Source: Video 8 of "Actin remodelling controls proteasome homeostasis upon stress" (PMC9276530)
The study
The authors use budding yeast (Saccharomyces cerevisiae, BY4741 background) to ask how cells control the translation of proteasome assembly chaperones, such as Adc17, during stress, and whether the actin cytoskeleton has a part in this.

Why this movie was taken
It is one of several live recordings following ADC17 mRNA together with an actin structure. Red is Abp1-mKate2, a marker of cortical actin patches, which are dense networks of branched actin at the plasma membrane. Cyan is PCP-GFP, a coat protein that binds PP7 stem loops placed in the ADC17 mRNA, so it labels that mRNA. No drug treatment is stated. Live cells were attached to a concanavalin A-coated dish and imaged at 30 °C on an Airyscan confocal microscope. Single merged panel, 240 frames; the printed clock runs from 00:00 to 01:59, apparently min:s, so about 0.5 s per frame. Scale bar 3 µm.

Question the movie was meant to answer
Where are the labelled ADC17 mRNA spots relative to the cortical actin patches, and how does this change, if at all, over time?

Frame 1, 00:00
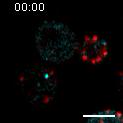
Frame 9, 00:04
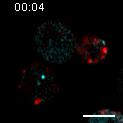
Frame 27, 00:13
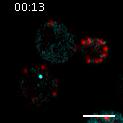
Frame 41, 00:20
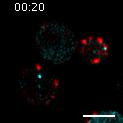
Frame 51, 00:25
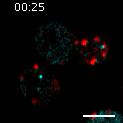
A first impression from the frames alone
The same mRNA focus alternates between carrying no Abp1 and carrying Abp1 at its centre. Seen: the bud's PCP-GFP focus is almost free of Abp1 at about 00:53, 00:58 and 01:15. At about 00:10, 00:54, 01:08, 01:43 and 01:45 it has Abp1 signal at its centre, sometimes with no separate strong patch at that point. The lower cell's brightest mRNA focus (00:00-00:31 and 01:37-01:40) stays almost free of Abp1 signal although it is at least as bright, so simple bleed-through of PCP-GFP is an unlikely cause. Inference: actin may repeatedly assemble and disassemble at an mRNA that outlives each round, for example an mRNA held at a recurrent endocytic site. Chance overlap in a patch-dense bud with little depth resolution is the main alternative. The earlier summary found only modestly more close coincidence than in time-shuffled data (25% against about 14%).

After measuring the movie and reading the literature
Cortical mRNA overlaps actin patches on and off
A labelled messenger RNA spot drifting along the edge of one yeast bud overlaps actin patches on and off; its total overlap was not measurably above chance, although the overlaps changed faster than chance predicted in this one track, and the source paper already shows such brief repeated contacts.

An ADC17 mRNA spot sits at the outer cortex of one growing bud, where endocytic actin patches are dense. The first reader saw it turn from cyan to white and back, and suggested that actin repeatedly assembles and disassembles on one lasting mRNA. The colour change is real. The suggestion is not supported, though one timing measurement means pure chance is not fully established either.

The alternation. In 155 of 240 clear frames, Abp1 at the spot falls to the clean-spot level in frames such as 108, 117 and 152 and rises well above it in 111-112, 207 and 212. There are eleven episodes; six start in a 44 s stretch without a long gap, where it is very probably the same spot. A bright lower-cell mRNA crosses the threshold in 0 of 109 frames, so bleed-through is not the main cause. Compression does whiten a cyan spot lying 2-3 pixels from a patch.

Amount. No excess is detectable: 50 at the mRNA, 54 +/- 8 at the same positions at other times, 52 +/- 10 at nearby rotated points. None of five foci in two movies exceeds its own null. Coincidence in 30% of frames would have been detected, 20% would not. Without allowing for bleed the bud does exceed a compression null, but so does the largely patch-free lower cell.

Timing. This went against a simple chance reading. Abp1 at the mRNA is forgotten faster than at controls following the same path: 2 s autocorrelation 0.16 against 0.54 +/- 0.12, and 0.51 +/- 0.10 with compression simulated. The effect comes from frames 95-183 and is absent in two of two Video 7 foci. Extra episodes depend on threshold and colour correction. The cause is untested; briefer overlaps are not what patch-length assembly on the mRNA predicts (inference).

Held at a recurrent site? The spot wanders 2 um. Of nine examinable onsets, six followed a move of 0.18 um or more; three began with the mRNA nearly still, and in five red was not already established at the destination. Ordinary patch turnover beside a resting mRNA would also give those.

Print. The source calls these contacts transient and dynamic, and Extended Data Fig. 3c marks two separate contacts of one mRNA within 5 s. Earlier work tracked patch-associated mRNAs with time-limited confinement.

Conclusion. The observation is genuine and already in the source. The likeliest reading (about 70%, inferred) is an mRNA in a patch-rich zone briefly overlapped by patches. A weak or very brief real interaction remains open (about 23%).

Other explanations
1. Real but weak or very brief interaction (affinity, or an mRNA slipping off or pushed by patches). For: fast turnover in 1 of 1 bud tracks, more episodes in Video 7's top cell, excess over the bleed-free compression null (p = 0.04 at quality 75; none of 25 shifts at quality 90), paper's counts of mRNA at patches. Against: no excess total overlap in 0 of 5 foci exceeding the null; subtraction factors 0.15-0.4 all give p >= 0.18; fast autocorrelation absent in 2 of 2 Video 7 foci. About 23%.
2. Actin repeatedly assembling on one persistent mRNA, or a recurrent site holding it. For: 3 of 9 onsets with a nearly still mRNA; extra episodes at some thresholds. Against: total overlap at chance, 2 um wander, no peak of red at the true time (50.2 at lag 0; 47.4 and 52.7 half a second either side), and overlaps shorter-lived than at control points, not patch-length. About 5%.
3. Whitening made only by bleed-through or chroma compression. For: compression alone gives ratios of about 0.3, and 0.5-0.9 with a patch 2-3 px away. Against: red uncorrelated with cyan in the bud (-0.08); lower cell 0 of 109. About 2% as sole cause; it does distort near misses.

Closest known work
Nearest: PMC9276530 (source; opened). Same: repeated transient ADC17 mRNA-Abp1 contacts. Left as new: only a chance test, and an unreplicated fast-timing result in one bud.
PMC3281097 (opened in passages): LAS17, BBC1 and VRP1 mRNAs at Sac6 patches in live yeast more often than control ARG3; a single mRNP confined ~29 s within ~300 nm, then released. Same: time-limited patch association. Differs: other mRNAs, with a control mRNA; confinement tracking, no two-colour on/off cycles seen in the passages read.
PMC10792233 (opened in passages): Ede1 phase separation needed for ADC17 recruitment; restates that Ede1 dynamically interacts with the mRNA; no Abp1 on/off trace found.
PMC11298713 (opened in passages): ADC17 mRNA relocalises to patches under cell-wall stress.
PMC6908435 (opened in passages): Abp1 patch dynamics, no mRNA.
PMC6977972 (abstract only): ~20 s patch lifetimes, fission yeast.

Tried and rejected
Withdrawn from the first draft: that the idea fails its own refutation test in full. That test required the same distribution AND timing as controls; amount matches, timing does not. Withdrawn: motion or jitter as the cause of extra switching, since the nulls share the path; and fixed cortical points as the autocorrelation comparison.
Rejected: all 207 detections as the main set, because weak ones fall on red through colour leakage (same conclusion, p = 0.38). Rejected: centre colour or luma alone as proof of Abp1; 86 of 116 lower-cell foci exceed the pure-cyan luma ceiling of 179. Rejected: first run on Video 7's right cell, which tracked the scale bar (redone). Rejected: far-rotated points as evidence of enrichment, since the bud is polarised. Rejected: the bleed-free compression null, which does not match the lower cell at quality 75 or 90 and overshoots at 50.

